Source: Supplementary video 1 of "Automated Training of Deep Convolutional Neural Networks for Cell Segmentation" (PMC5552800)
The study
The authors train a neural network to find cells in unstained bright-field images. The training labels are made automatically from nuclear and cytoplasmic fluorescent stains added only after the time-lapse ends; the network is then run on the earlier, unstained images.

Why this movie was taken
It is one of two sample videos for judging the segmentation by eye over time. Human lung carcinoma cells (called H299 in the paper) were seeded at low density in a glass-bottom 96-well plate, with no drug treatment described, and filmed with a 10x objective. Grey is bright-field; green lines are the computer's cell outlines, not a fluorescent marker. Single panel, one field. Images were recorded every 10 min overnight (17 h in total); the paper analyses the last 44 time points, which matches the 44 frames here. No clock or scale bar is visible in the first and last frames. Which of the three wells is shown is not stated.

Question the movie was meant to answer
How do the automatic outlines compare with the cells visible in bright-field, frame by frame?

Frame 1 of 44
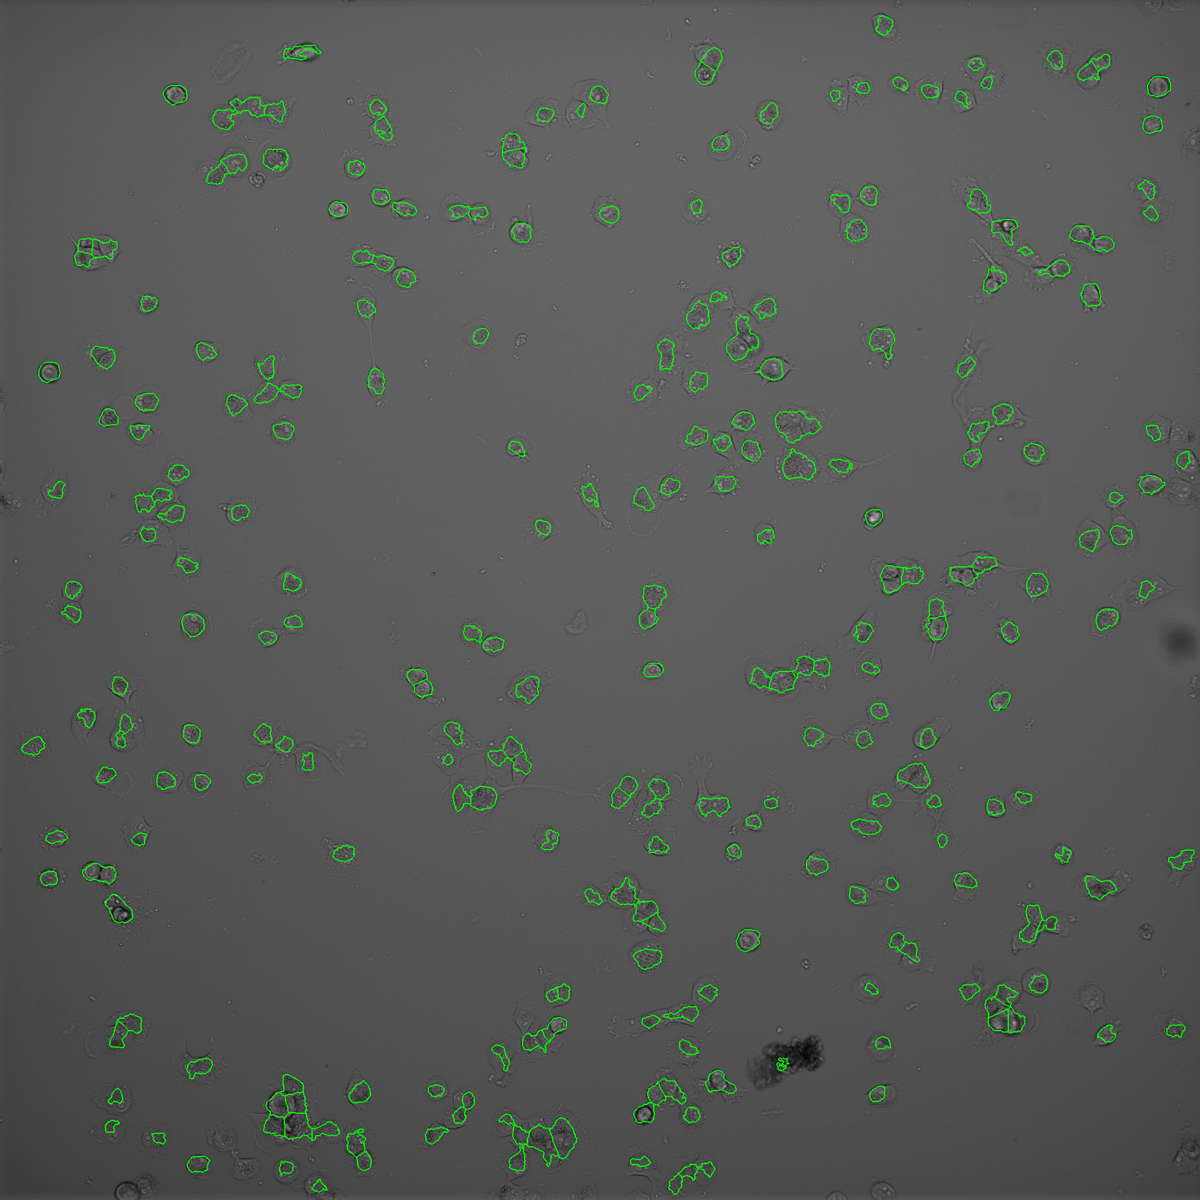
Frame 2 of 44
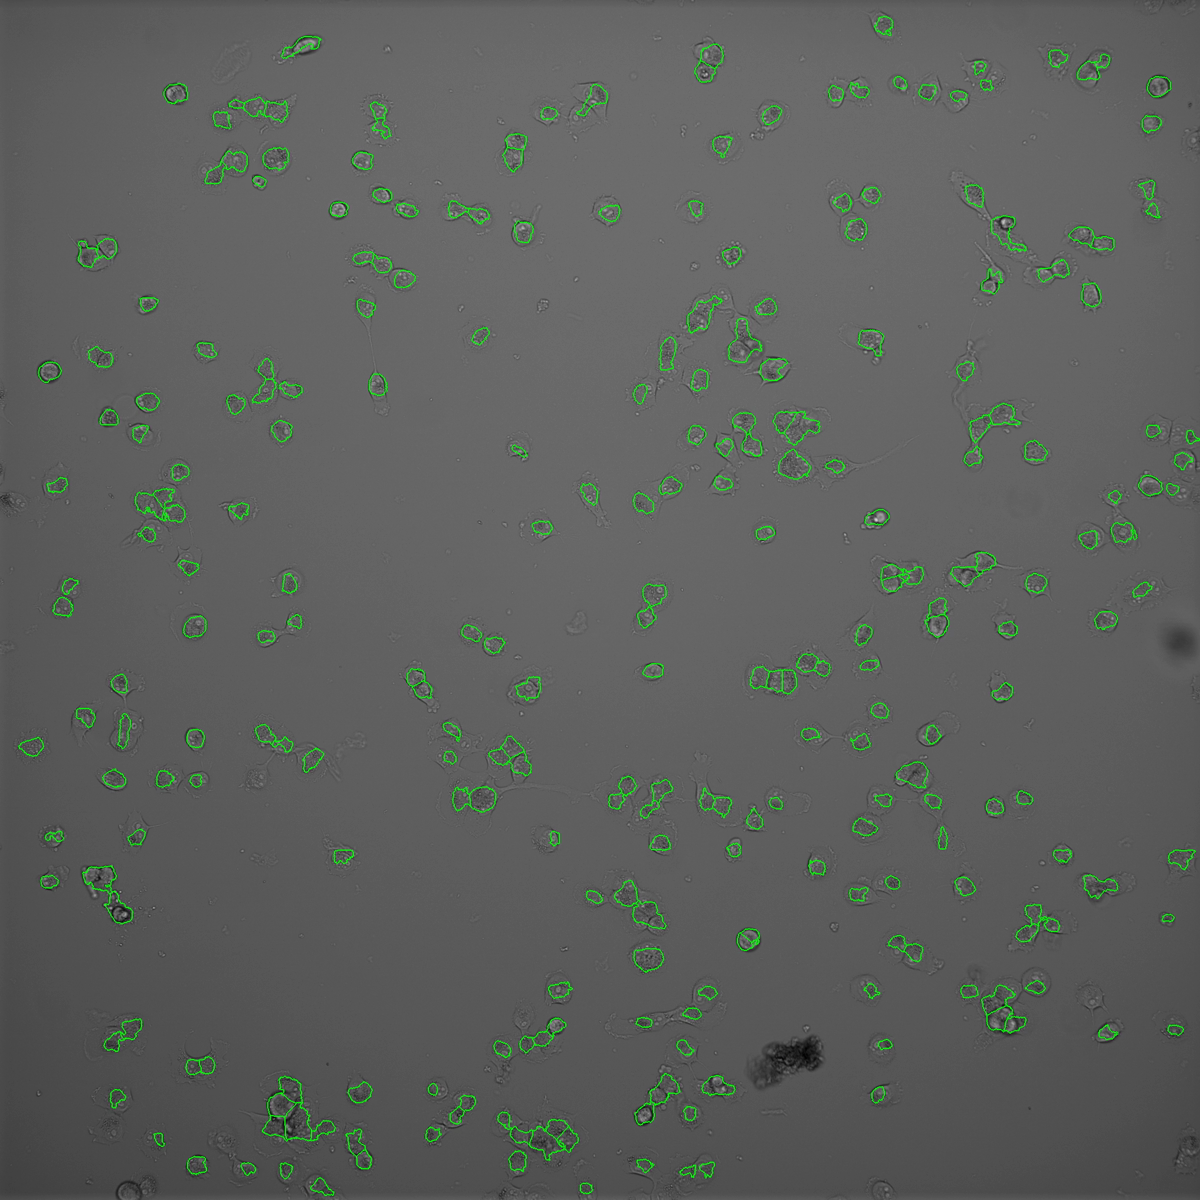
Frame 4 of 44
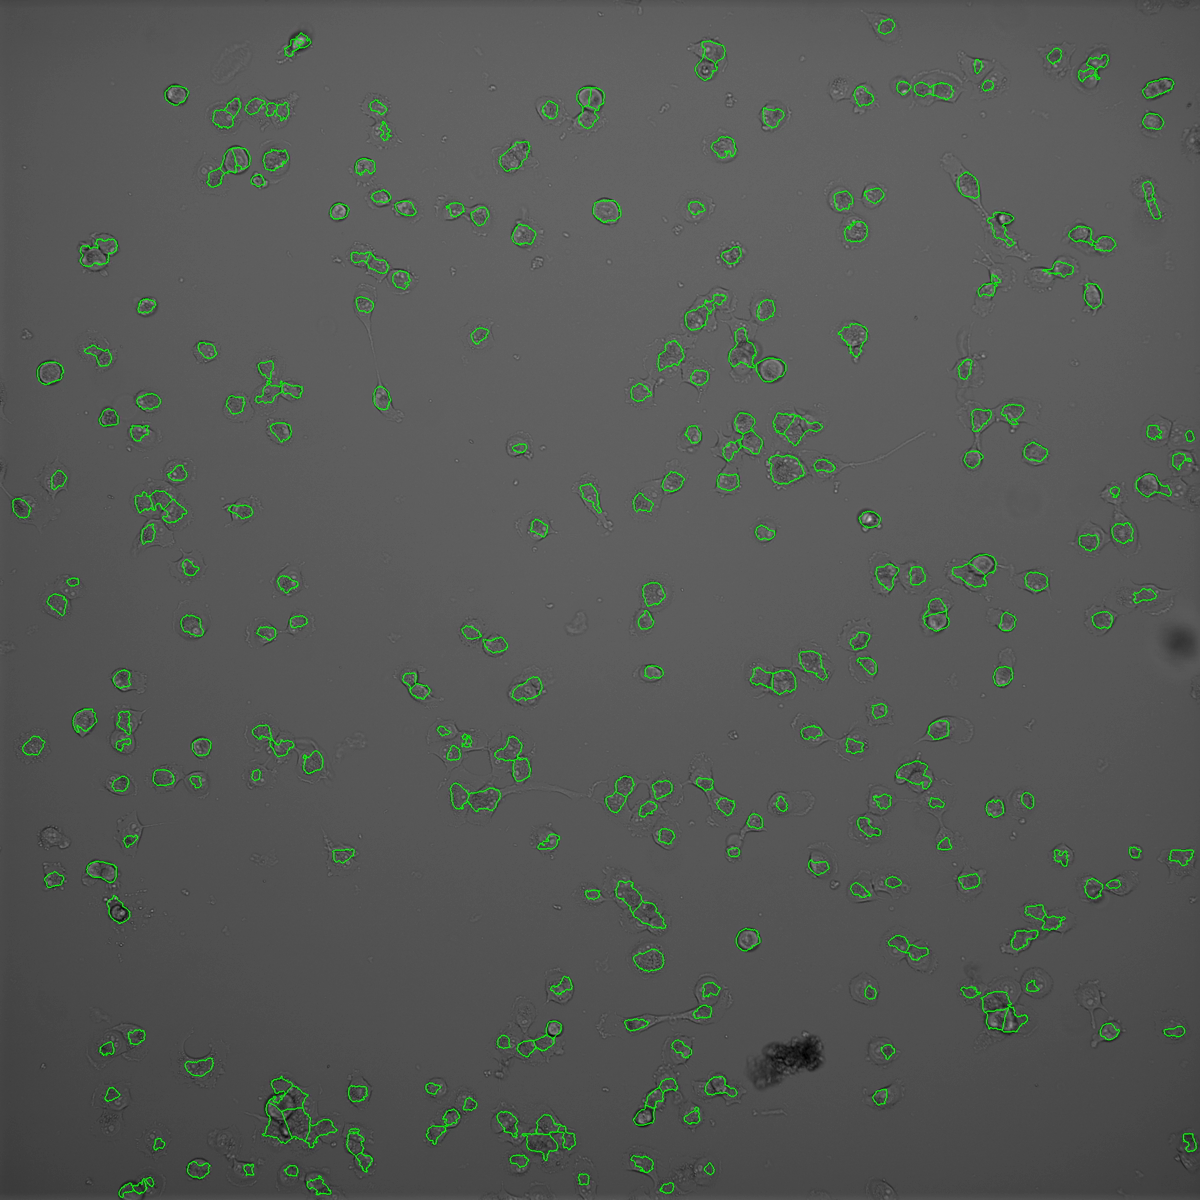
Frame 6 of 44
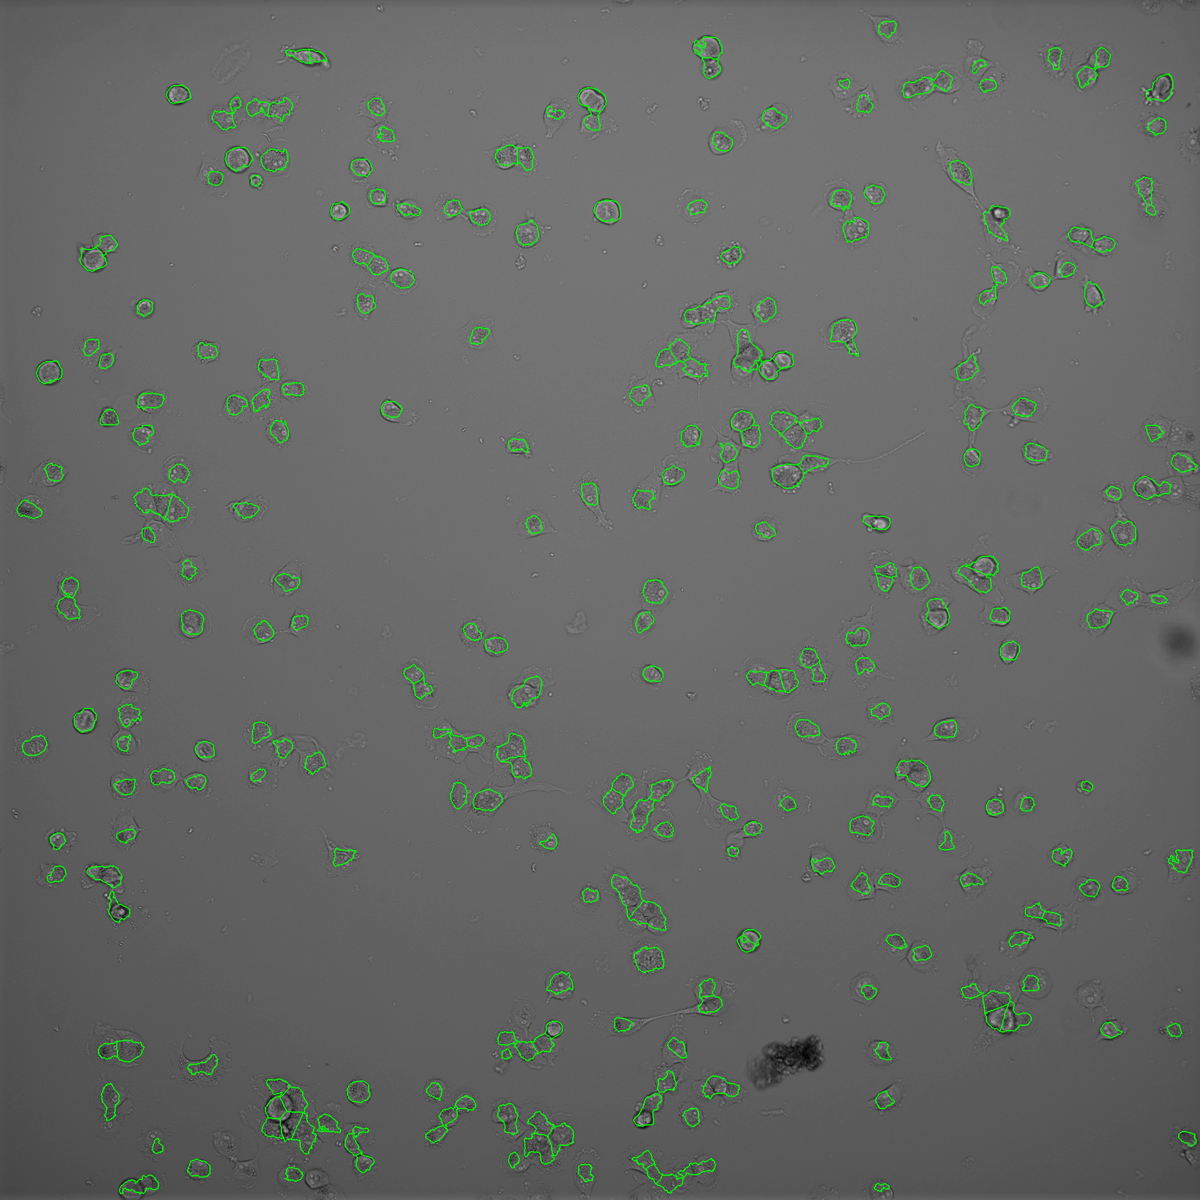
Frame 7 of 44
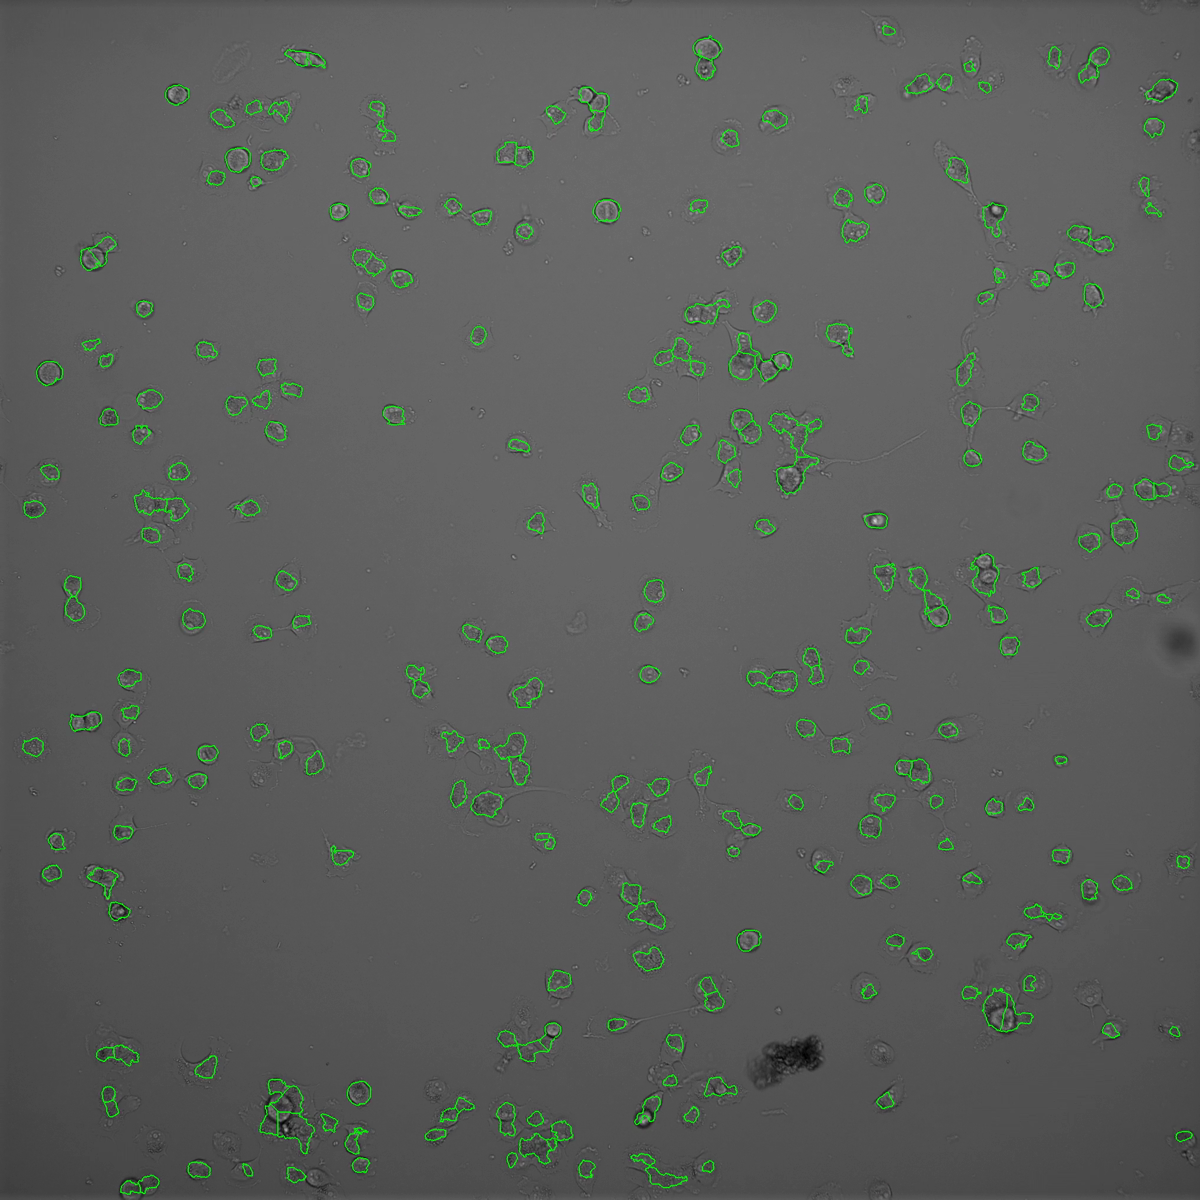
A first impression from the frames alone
Long-rounded cell blebs for over an hour, then fragments: candidate death in mitosis. Seen: the cell is round and smooth for over two hours from the first frame, blebs from about frames 14-15 without a furrow, sheds beads from about frame 24 and breaks up. Established: delayed mitosis can end in apoptosis, and apoptosis involves blebbing and fragmentation; poor attachment can also cause death. Inference: the long smooth phase followed by long blebbing fits mitotic arrest ending in death. No drug is described, so this would be spontaneous. No metaphase band was visible, so mitosis itself is unproven.

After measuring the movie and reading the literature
Round lung cancer cell blebs, then falls apart
One untreated lung cancer cell stays round for at least two hours, bubbles at its surface for about an hour and a half and breaks into pieces that stay put, which looks like ordinary apoptosis; the movie cannot tell whether it was trying to divide beforehand.

What cannot be tested comes first: the movie has no DNA, caspase or membrane marker, and the frames before this clip were discarded. Neither apoptosis nor mitosis can be proved for this one cell.

The first reader described it correctly. At about (750,940), it is a smooth disc some 22-23 px across from frames 1 to 13, at least two hours, and its centre hardly moves. The rim deforms at frame 14 and is covered in blebs by frame 15; local contrast doubles. Blebbing lasts 80-100 minutes with no furrow. At frames 22-25 a bright bud swells and separates as a sphere. Small beads appear at frames 24-25 and number about a dozen by frame 27, though that count includes some debris. The remnant never recovers. Neighbours do not change at that moment, so focus or compression is not responsible.

This is most simply apoptosis-like death, inferred from shape. Video 2 has two similar corpses, but they were already blebbed at its first frame and do not test what came before.

Death in mitosis is possible but unproven, and the measurements are mixed. In favour, the cell was round for longer than 11 of 11 divisions followed; ten took about 20-60 minutes and one about 100-110. Against, it is smaller than the three video 2 mitoses measured the same way, duller inside than two of them, darker at the rim, and overlaps a long-round cell that was not seen to divide. All three other long-round cells followed were not seen to divide, and one of these rounded up, stayed round for about four hours and then changed abruptly. Rounding outside mitosis is therefore at least as likely. No metaphase band is seen, but one was clear in only one of three enlarged divisions, so this says little.

The paper does not discuss cell death. It uses the movie as a segmentation example, and the figures and supplements opened show no cell fates. The nearest paper opened describes blebbing and death in mitosis of paclitaxel-treated HCT116 cells. Lung cancer cells have been scored by the same rounding and blebbing criteria, and bead-like shedding is described in apoptotic monocytes. All that remains is one unmarked, drug-free example.

The event is real but ordinary. The authors' discarded earlier frames would show how it rounded; chromosome and caspase markers would be needed for the rest.

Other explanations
1. Death in mitosis, the first reader's candidate (about 0.35, within the death reading). Deciding tests (chromosomes, cyclin B, earlier frames) cannot be run. For: round for at least 120 min, longer than 11 of 11 divisions; interior variation 12-14 like three video 2 mitoses (12-15); unlike two small bright static cells (15-17 px, interior +23 to +33). Against: by the same radial measure the target is smaller (21 px) than those three mitoses (23-25 px); its interior (+4 to +8) matches one of them (+8) but is below the other two (+13 to +19); its rim is darker (-38 to -53 against -27 to -33), though drawn outlines contaminate that value. The non-dividing 580,570 in video 2 overlaps it (19-23 px, 0 to +5). No metaphase band is seen; one was clear in only 1 of 3 enlarged divisions (508,393), so its absence is weak evidence.
2. Interphase rounding, poor attachment or dying before the clip (about 0.5). For: no spread skirt, immobile; 3 of 3 other long-round cells followed (main 646,1115 and 297,53; video 2 580,570) were not seen to divide, and 297,53 rounded from an elongated shape, stayed round from about frame 16 to 40 and then changed abruptly at 41-44. Against: floating debris was washed off, and about 16 h after seeding most neighbours had spread; 646 and 297 are smaller and brighter than the target.
3. Normal division with polar blebbing (<0.03): no furrow or spreading daughters.
4. Necrosis or lysis (about 0.07): separate bodies and long blebbing argue against; integrity unmeasured.
5. Focus, compression or outline artefact (<0.01).

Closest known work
Nearest: PMC5081682 (opened at passages): HCT116 in paclitaxel; chromosome condensation at 25.3 h, blebbing at 25.6 h, death in mitosis. Same: blebbing then death in a candidate mitotic cell. Differs: drug arrest, condensation reported. Left as new: only a single unmarked, drug-free example, with mitosis unproven.
PMC7893169 (opened at passages): NCI-H460 lung cells; mitotic entry scored by rounding, death by retraction and blebbing in DIC; control mitosis 31.33 +/- 4.34 min, 155 min on average in paclitaxel. Differs: drug or knockdown, fates followed from entry.
PMC3006339 (opened at passages): death during arrest, 18.0 h average in HeLa after Cdc20 knockdown. Differs: imposed and much longer.
PMC4490561 (opened at passages): blebbing then bead-like bodies in apoptotic monocytes; no beaded apoptopodia in squamous or cervical epithelial cells. Strings are not resolved here.
PMC10551030 and PMC11205186 (opened at passages): label-free work treating mitosis and death as routine classes.
PMC4110749 (opened at passages): death of dissociated stem cells after plating; a precedent for rival 2 in another cell type.

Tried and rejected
Wrong coordinates first, corrected to (750,940). Calling mitosis from size and brightness: rejected; the target is smaller than the three video 2 mitoses and overlaps a non-dividing cell, and the radial profile failed on one mitosis (774,301: shifting, too-small diameters). Reading a metaphase plate in frames 1-13: only vague patches, partly covered by outlines. Round time as proof of arrest: rejected; it exceeds 11 of 11 divisions, but 3 of 3 other long-round cells were not seen to divide, and 232,153 stayed round for about 12 frames before an unclear, out-of-focus event. Literature searches for spontaneous mitotic death in this line gave no direct match; a search miss is not proof of absence.

